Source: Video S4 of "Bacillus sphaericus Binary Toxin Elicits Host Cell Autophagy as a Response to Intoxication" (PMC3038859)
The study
Bin is a mosquito-killing toxin made of two subunits, BinA and BinB. Earlier work showed that it causes vacuoles in the cytoplasm of mosquito larval gut cells. The authors use MDCK dog kidney epithelial cells engineered to express the mosquito Bin receptor, Cpm1, to study how the toxin acts on cells and where it goes.

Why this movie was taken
To follow the labelled toxin and the shape of the cells in the same living cells over time, including through division. MDCK-Cpm1 cells were kept at 37°C with equal amounts of BinA-Alexa 488 and BinB-Alexa 543 (50 nM). Four panels show the same field: top left, transmitted light (phase contrast); top right, green, presumably BinA; bottom right, red, presumably BinB; bottom left, yellow, probably the green-red overlay (panels are not labelled). One frame every 15 min, 11 frames, about 2.5 h. A figure panel selected from this movie starts 16 h after toxin addition; whether the file starts then is unsure. No clock or scale bar.

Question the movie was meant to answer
Where are the two toxin subunits in the cells over time, and how do their distribution and the appearance of the cells change, if at all?

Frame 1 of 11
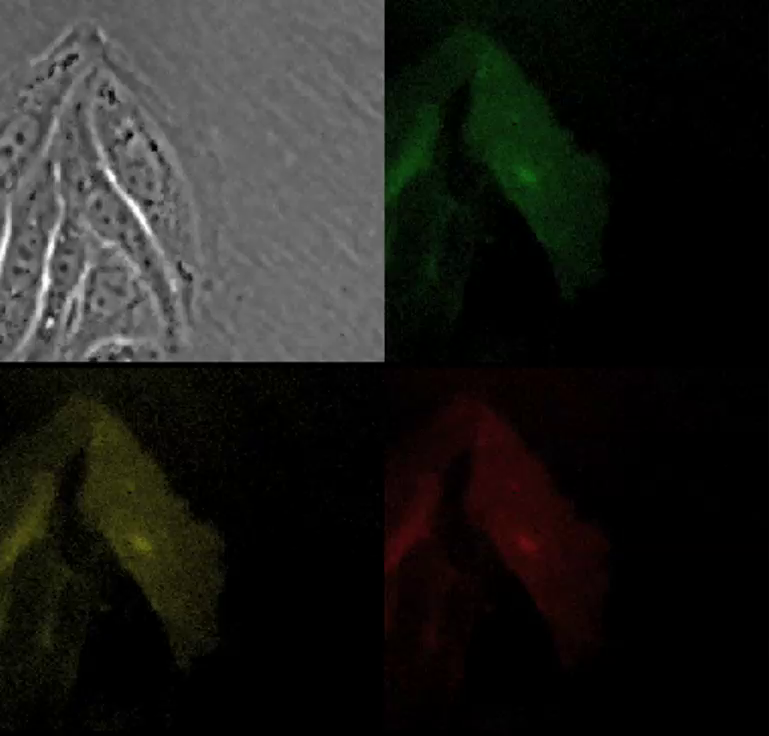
The system is a small island of MDCK kidney epithelial cells, joined side by side, that display the mosquito receptor Cpm1. In mosquitoes this receptor is a GPI-anchored α-glucosidase on the gut cell surface. From other work, BinB is the main receptor-binding subunit and BinA is needed for toxicity. The experiment asks whether the two subunits stay on the membrane, enter together or separate, and whether the cells vacuolate as larval gut cells do.

At this point the toxin has already bound, very unevenly from cell to cell. The cell at the free edge carries both subunits across its whole spread area, out to its thin margin, while its inner neighbour is almost unlabelled. Probably the two differ in how much Cpm1 they display. The sheet-like signal fits toxin on the plasma membrane, though cytosolic toxin could look similar at this resolution. BinA and BinB also share one brighter spot over or beside the edge cell's nucleus, perhaps an early endocytic store, although thicker cytoplasm there could contribute.

The cells look healthy: they are spread and attached, with nucleoli visible in intact nuclei and bright phase ridges along cell borders. Small dark granules and a few pale patches are present, but no large, clear vacuoles.

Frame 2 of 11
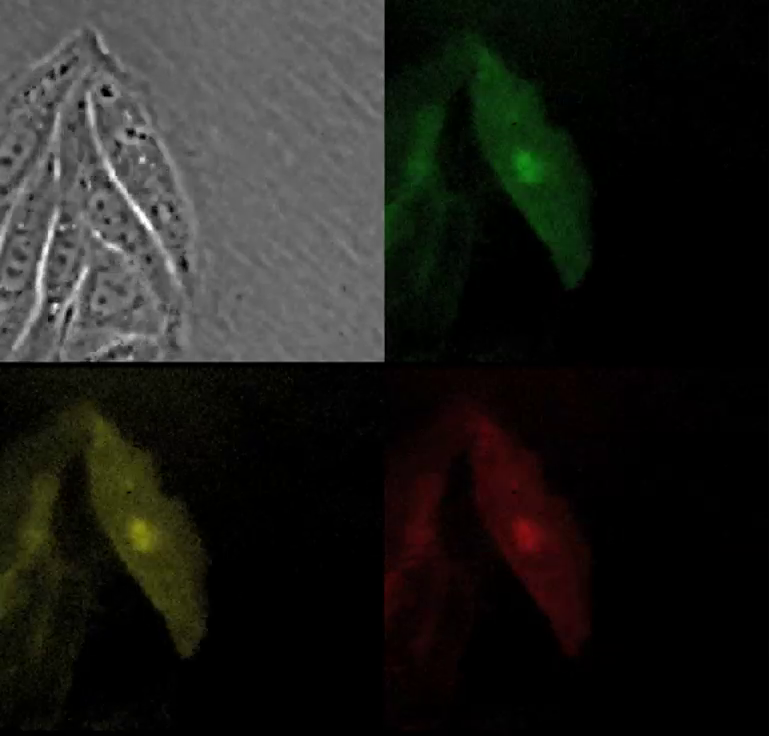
The edge cell is drawing in its free margin while both toxin subunits become more concentrated in one central store. Over about 15 minutes its broad, thin skirt toward the open substrate retracts and the cell becomes narrower, while its border with the unlabelled neighbour stays put. Retraction probably reflects actomyosin pulling in a lamella. It could be ordinary edge dynamics, early rounding before division or a toxin effect, and one interval cannot separate these.

The small streak of BinA and BinB is now a larger, rounder and brighter patch, matching in both channels. This strengthens the case for an endocytic store near the nucleus fed by the two subunits together, though local thickening of the retracting cell would also brighten it. The slightly stronger sheet signal may simply be the same toxin over less area.

The inner neighbour remains nearly unlabelled. Small pale spots are visible in the edge cell, but there are no large, clear vacuoles.

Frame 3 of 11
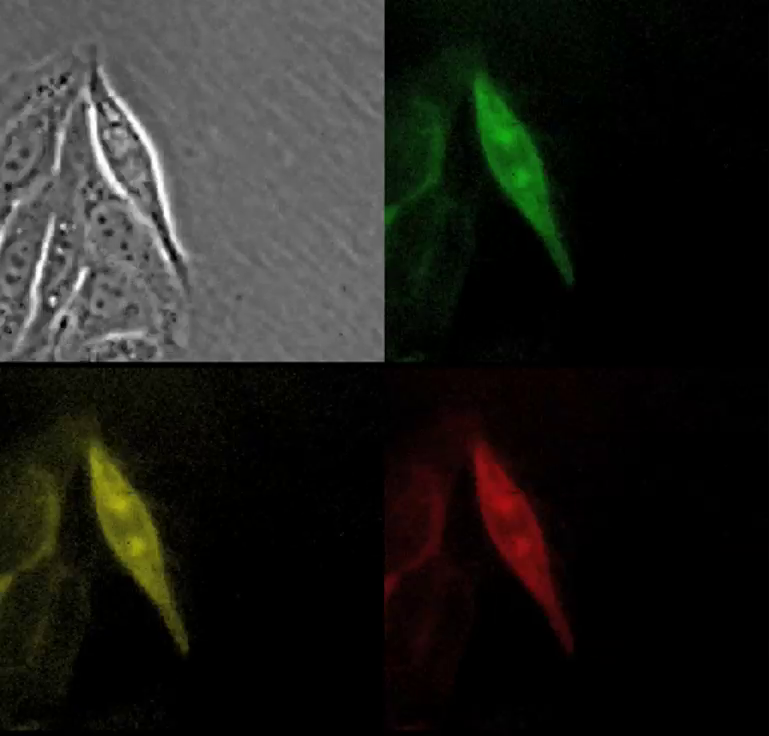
The edge cell is pulling itself up into a thick spindle, and its toxin store has become two, which makes preparation for mitosis the leading explanation for the earlier retraction. The broad free margin is gone and bright phase ridges flank a narrower, taller body, yet both pointed ends stay anchored. Its labelled area shrinks by about a third while the summed BinA and BinB signals rise by less than a tenth, so the brighter body mainly reflects thickening rather than new uptake.

The two subunits now share a pair of bright patches along the cell's long axis, with dimmer cytoplasm between them. In other cells, endosomes that cluster around the centrosomes can separate with them as the spindle poles form, so the toxin may be riding in such endosomes. No chromosomes or spindle are visible, so simple fragmentation of the store remains possible.

A cell deeper in the island, already labelled from the start, now shows its toxin as a line along its curved border, fitting membrane-bound toxin. The cell between remains nearly unlabelled. No clear, large vacuoles are evident, and the edge cell's pale interior texture could come from its thickening.

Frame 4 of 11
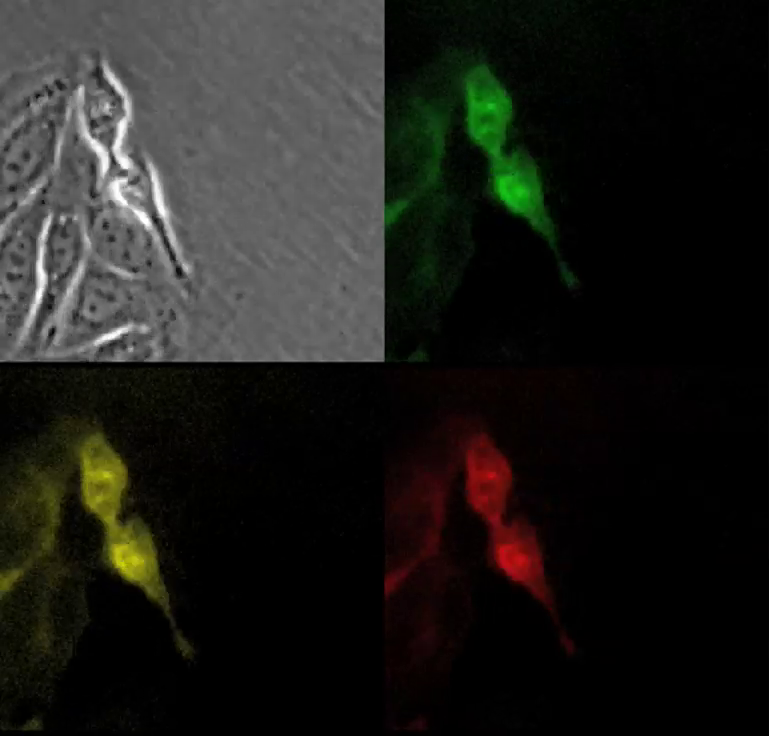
The edge cell is in cytokinesis, which confirms that its earlier retraction and thickening were preparation for mitosis. Within about 15 minutes the spindle-shaped body has pinched at its middle into two daughters, still joined by a narrow, toxin-labelled neck. Chromosome separation, not resolved here, presumably fell in this gap, followed by contraction of an actomyosin ring. The daughters never rounded fully, and the outer one keeps its long anchored tail.

Both daughters inherit BinA and BinB, still matching in the two channels. One holds small bright spots around a dimmer centre; the other has a larger, brighter cluster. The dim centre may be a reforming nucleus that excludes toxin-bearing endosomes. This favours partitioning of the store at division over simple fragmentation, although the shares look unequal and cell thickness affects brightness.

The toxin load has not prevented furrowing. The daughters' interiors look granular, but no large, clear vacuoles are evident, and the inner neighbour remains nearly unlabelled.

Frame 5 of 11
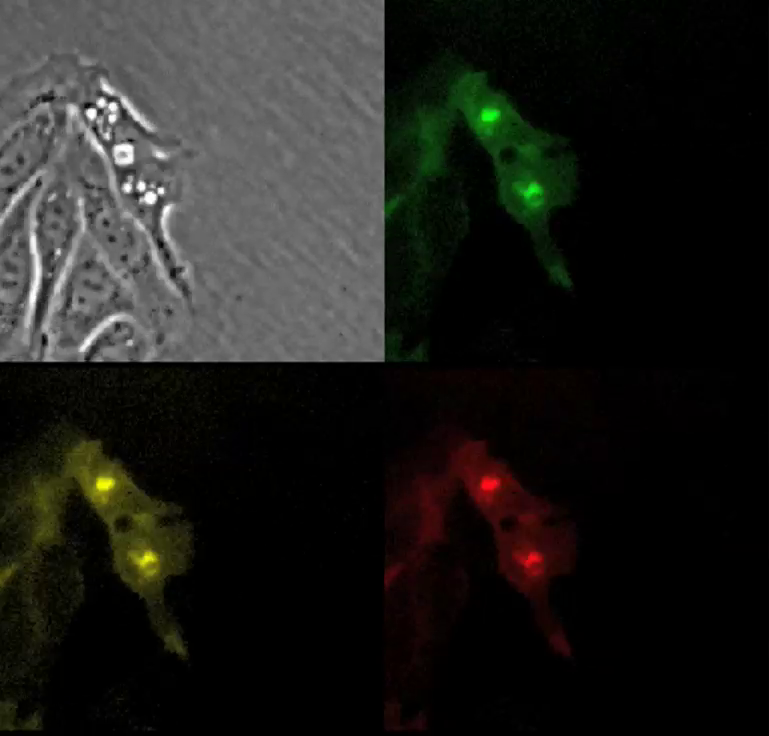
Both daughters now contain conspicuous vacuoles, which were not evident 15 minutes ago. Each has a cluster of round, phase-bright compartments, whose brightness fits watery contents. Nearly unlabelled neighbours lack such clusters, but so does a deeper, undivided cell about as brightly labelled as the daughters' diffuse signal. Recent division, or how much toxin has been internalised, may therefore matter as well as total load. Swelling or fusion of endocytic compartments is a plausible source. Some vacuoles may have formed earlier: the pale, granular interiors in the last two notes could have been small vacuoles masked by cell thickness.

BinA and BinB have condensed together into one compact bright store per daughter, lying within the vacuole cluster. A larger space beside the former neck is a dark hole in both channels, as dark as the open cleft on the neck's other side, with a toxin-labelled bridge between them. Its bright rim and duller centre differ from the solidly bright vacuoles. It is therefore probably a pocket of medium left in the cleavage furrow, though a vacuole spanning the full thickness of the cell is possible.

The daughters are respreading, which probably dims their diffuse signal. The neck has broadened and a cleft remains on the free side; whether they are fully separated or the furrow has partly regressed is unresolved.

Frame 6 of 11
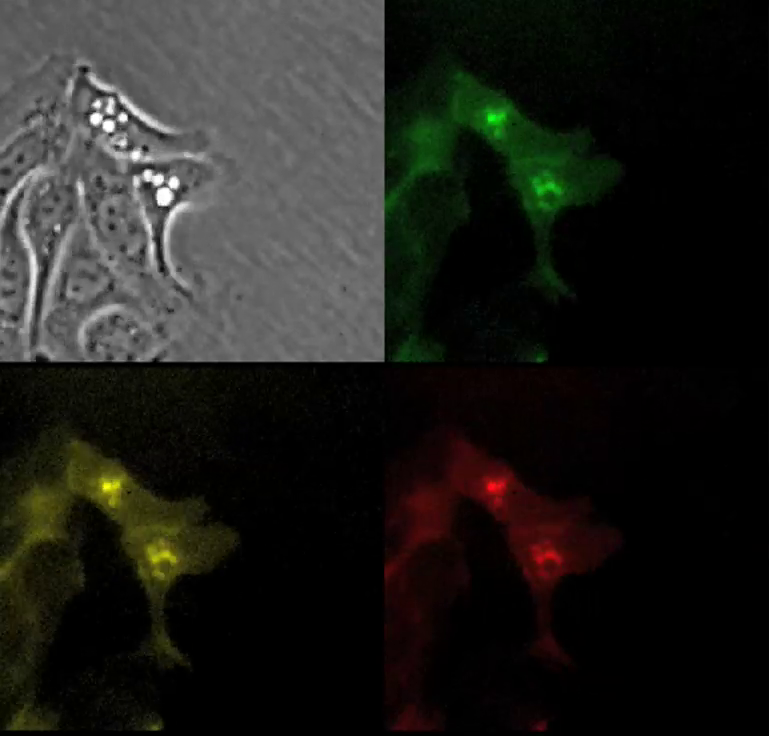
The two daughters have completed the division as separate cells, or nearly so. A continuous phase ridge now runs between them out to the free edge, arguing against furrow regression, although a fine midbody bridge could persist. Each extends a thin, toxin-labelled lamella onto open substrate, and the outer daughter's concave edge suggests tension between its anchorage points. Adhesion and motility therefore still work in vacuolated cells.

The vacuoles persist in both daughters, and the outer one's largest has about doubled in projected area. There, BinA and BinB have opened from a compact patch into a shared ring around that vacuole. The ring is lopsided, about twice as bright on the side facing the other vacuoles as on the opposite side, as if the vacuole is swelling into the store and pushing it aside. An even coat on the vacuole membrane would look more uniform. A reconstruction from the same study agrees: BinB sits in a compact store near the nucleus and is absent from Rab7-positive giant vacuoles. In the sister, the bright store lies among the vacuoles.

The dark, toxin-poor space by the former neck is gone, and the new border runs close to where it lay, which fits closure of a cleft between the daughters. Weakly labelled neighbours still lack such clusters.

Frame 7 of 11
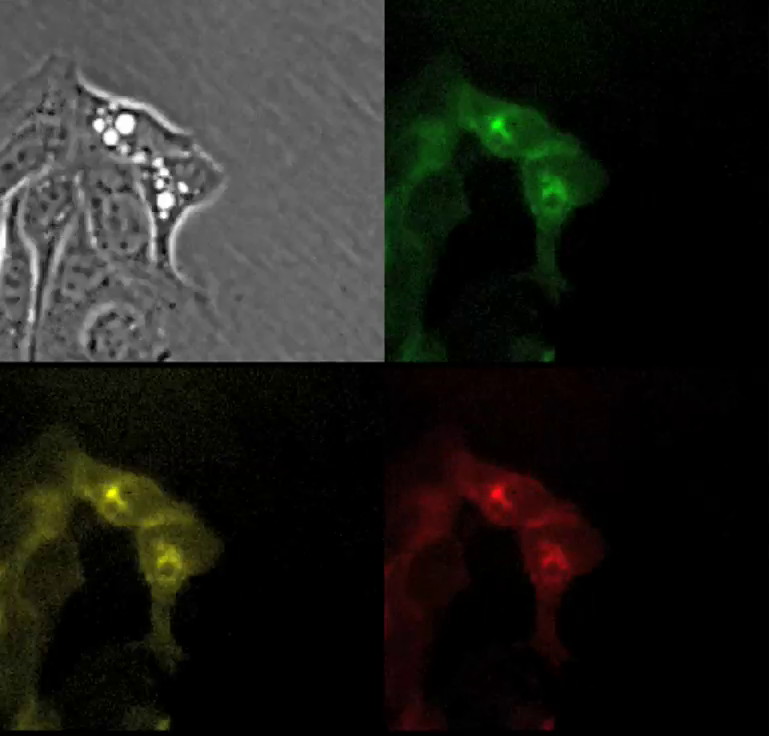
The vacuoles are growing as well as remodelling within 15 minutes. The inner daughter's cluster of similar-sized vacuoles now has one clearly larger member, two medium ones and several small ones, and the cluster's total projected area has nearly doubled. Fusion alone would merge the same volume into a smaller projected area, so the compartments have probably taken in water and membrane, with or without mergers that the interval is too long to catch. The outer daughter keeps its dominant vacuole and shows more small ones around it, either newly swollen or moved into view.

BinA and BinB still match. They persist as an uneven ring around the outer daughter's large vacuole, and in the inner daughter the store now has arms that run between vacuoles, with dark lumens beside them. Signal is strong only on the sides of the vacuoles that face the store, so toxin-bearing endosomes squeezed between vacuoles explain both patterns better than toxin spread over vacuole membranes.

Both daughters have drawn back their thin lamellae, leaving a smoother free edge, while the outer one's tail stays anchored. A toxin-bright line now marks their shared border, supporting two apposed plasma membranes. The poorly labelled neighbours still lack such vacuole clusters.

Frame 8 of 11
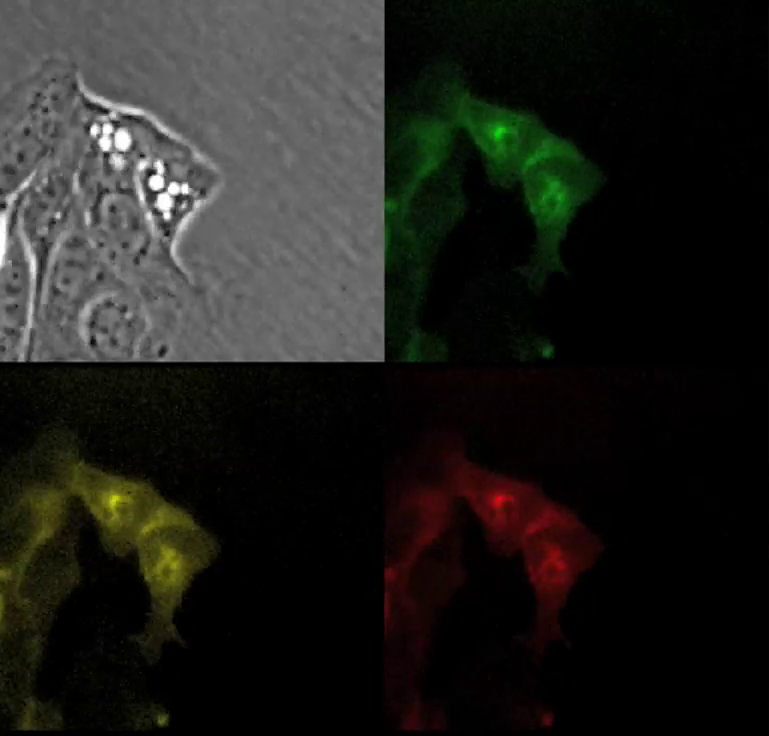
The vacuoles keep coarsening, and the outer daughter now shows it most clearly. Where it had a chain of small vacuoles, a second large one sits beside the original, with fewer small ones nearby. The total vacuole area in this daughter also rises by roughly half, so swelling contributes as well as any fusion, although a shift in focus could add to it. The inner daughter keeps its largest vacuole, unchanged in size, beside several medium ones, so growth is not uniform.

BinA and BinB rearrange together. The outer daughter's ring has become a lobed network with several dark lumens, and the inner daughter's bright spot with arms now curves around one. The second large vacuole in the outer daughter has almost no bright rim on the side away from the store. Toxin therefore follows the spaces between vacuoles, probably in endosomes packed there, rather than coating each vacuole or filling it.

The inner daughter pushes a toxin-labelled lobe toward its unlabelled neighbour, and the outer daughter's tail is broader, ending in a forked foot. Both cells therefore remain adherent and able to remodel their shape. The unlabelled neighbour still lacks such vacuoles.

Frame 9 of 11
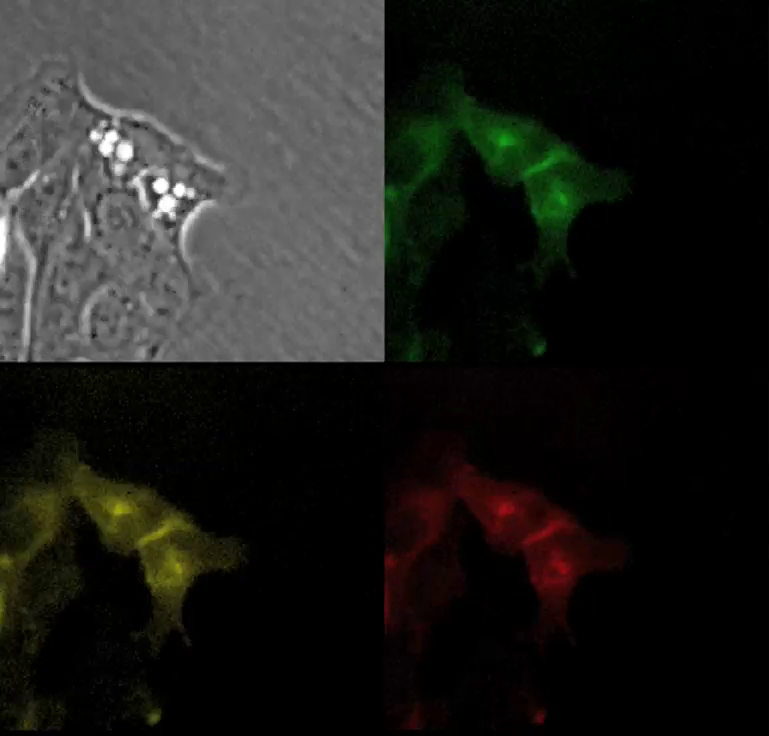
The daughters are strengthening or steepening their shared border while their vacuoles largely hold steady. The toxin-labelled contact, a broad arc 15 minutes ago, is now a sharp, straighter line in both BinA and BinB. Two toxin-bearing membranes standing upright against each other would give this doubled signal, and straightening suggests tension along a maturing junction; local toxin enrichment or a focus change could add to it. A substantial toxin pool therefore probably still sits at the cell surface.

The outer daughter sends a thin, toxin-labelled lamella onto open substrate, while its tail's forked foot has narrowed to fine strands, so it is redistributing its adhesions.

Both large vacuoles in the outer daughter and the inner one's cluster persist, with some small ones near the border no longer evident. Coarsening has thus slowed. BinA and BinB again appear as a compact store in the inner daughter and a spot with a faint ring in the outer, so last time's lobed network was transient or is now out of focus.

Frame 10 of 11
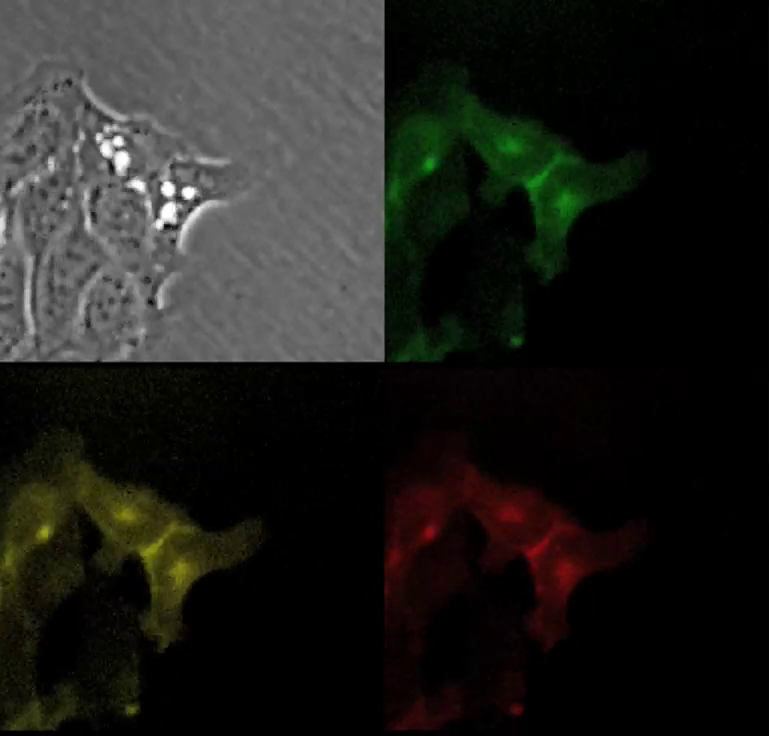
The outer daughter is pushing out a leading arm while shortening its old tail, so its traction is shifting to a new side. The toxin-labelled lamella has lengthened over open substrate and the tail's fine strands have become a short, blunt end. The bright BinA and BinB border persists, and the inner daughter sends a labelled lobe in among, or over, its unlabelled neighbours. Vacuolated cells therefore still move and hold contact.

The vacuoles have stopped growing for now. The largest in each daughter is no bigger than 15 minutes ago, and the total vacuole area is down by about a fifth, from shrinkage, overlap or a focus shift. In both daughters the largest vacuole looks elongated, with a small neighbour no longer fully separate; fusion, overlap in depth and squeezing by the reshaping cell all fit. The toxin stores are broader and dimmer, from dispersal or a focus shift.

A labelled cell deeper in the island now shows a compact spot of both subunits without a comparable vacuole cluster. If this is internal toxin, concentrating it does not immediately bring large vacuoles; a time lag, dose or recent division may matter.

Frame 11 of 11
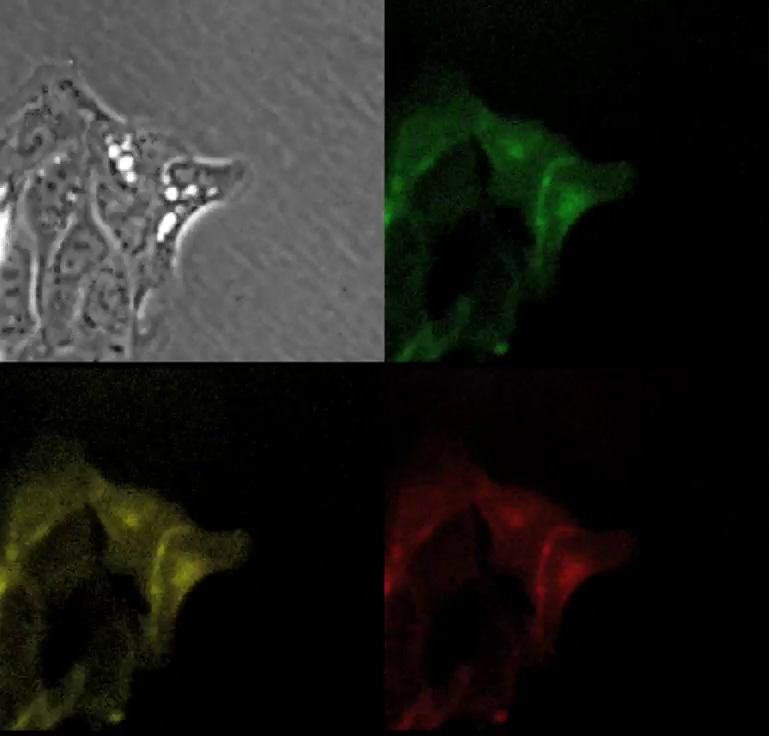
The daughters are extending their contact while the outer one consolidates its leading arm. BinA and BinB now outline a long curved border down much of the outer daughter's inner side, as the inner daughter fills in beside it where its unlabelled neighbour lay. The arm is shorter and thicker with a clear phase edge, probably a partly retracted lamella, and the old tail has thinned.

The outer daughter's largest vacuole is now one long, tapered body that includes its former small neighbour, so the two have fused or lie end to end. A freshly fused watery vacuole should round up well within 15 minutes, so its shape in two successive frames suggests squeezing between the new border and the concave free edge. In the inner daughter, the elongated vacuole now reads as a large round one beside a smaller one, which fits two overlapping vacuoles coming apart, or fission. Neither daughter's vacuole area has grown overall.

Both subunits still share a bright store among the vacuoles, while the compact spot in the deeper labelled cell is no longer seen where it was. Over the movie, the subunits stayed together at the resolution available, and the vacuolated cells remained attached and mobile, with no visible lysis.

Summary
In these MDCK-Cpm1 cells, Bin toxin binds very unevenly, probably according to how much receptor each cell displays, and part of it gathers in a store near the nucleus. At 0 min of the movie, a spread edge cell carries both subunits over its whole area and in one small bright spot, without large vacuoles. It retracts its free margin (15 min), thickens as its store becomes two (30 min), and is in cytokinesis by 45 min, so the toxin load did not block division. At 60 min both daughters contain phase-bright vacuoles and a compact toxin store. By 75 min they are separate or nearly so, and a dark gap beside the former neck, probably medium in the furrow, has closed. Total vacuole area roughly doubles from 60 to 105 min, by swelling and perhaps fusion, then falls by about 30% by 150 min, part of which may be focus or overlap. The daughters meanwhile respread, build a toxin-bright shared border (sharp by 120 min) and extend and retract lamellae. They remain attached, without visible lysis. Neither weakly labelled neighbours nor a deeper, comparably labelled cell that did not divide shows such vacuole clusters.

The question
The movie answers this partly. BinA and BinB keep matching distributions throughout: diffuse or surface-like signal (frame 1), two inherited stores (frames 3–4), then compact stores or lopsided rings among vacuoles (frames 5–8), plus a shared cell border (frames 9–11). Vacuole lumens are toxin-poor, and bright toxin borders only the vacuole sides facing the store, so the stores look wedged between vacuoles rather than coating them. The study's Video S8 supports this: BinB is excluded from Rab7-positive giant vacuoles. The cell's appearance changes clearly, from no large vacuoles (frame 1) to persistent ones after division (frames 5–11). Widefield-like images cannot exclude sparse toxin on vacuole membranes, or prove that the subunits stay bound. With one dividing cell, no toxin-free control and no single-label control for channel bleed-through, causation is unproven.

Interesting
1. Vacuoles became evident just after cytokinesis (frames 4–5). Videos S2 and S3 repeat this timing in other dividing cells, but Video S1 shows smaller vacuoles within the first few hours in many cells with no visible division, so mitosis probably amplifies vacuolation rather than being required. In other cells, recycling falls in mitosis while endocytosis continues, so membrane accumulates in endosomes until recycling restarts (PMC2198941), although another study finds clathrin-mediated uptake shut down in early mitosis (PMC3924242). Confidence is moderate for the timing, low for the cause. Image many cells from toxin addition, with and without a mitotic block, including toxin-free dividing cells.

2. The toxin store became two before furrowing, and each daughter later held one compact store. Toxin may sit in recycling endosomes that follow the centrosomes, since Rab11 endosomes gather at centrioles in other cells (PMC8933627), separate from the Rab7-positive swelling compartments. Confidence is moderate for partitioning, low for the compartment. Test with live Rab11, Rab7 and centrosome markers, LC3 for autophagy (which Bin induces in receptor-expressing MDCK cells, PMC8402332), and fast confocal imaging.

3. Toxin signal became strong at the daughters' border (frames 9–11). Cpm1-bound toxin may recycle to, or be retained at, the contact, but two upright membranes alone would brighten it. Confidence is low. Compare toxin with a neutral membrane dye, and photobleach the border to measure resupply.

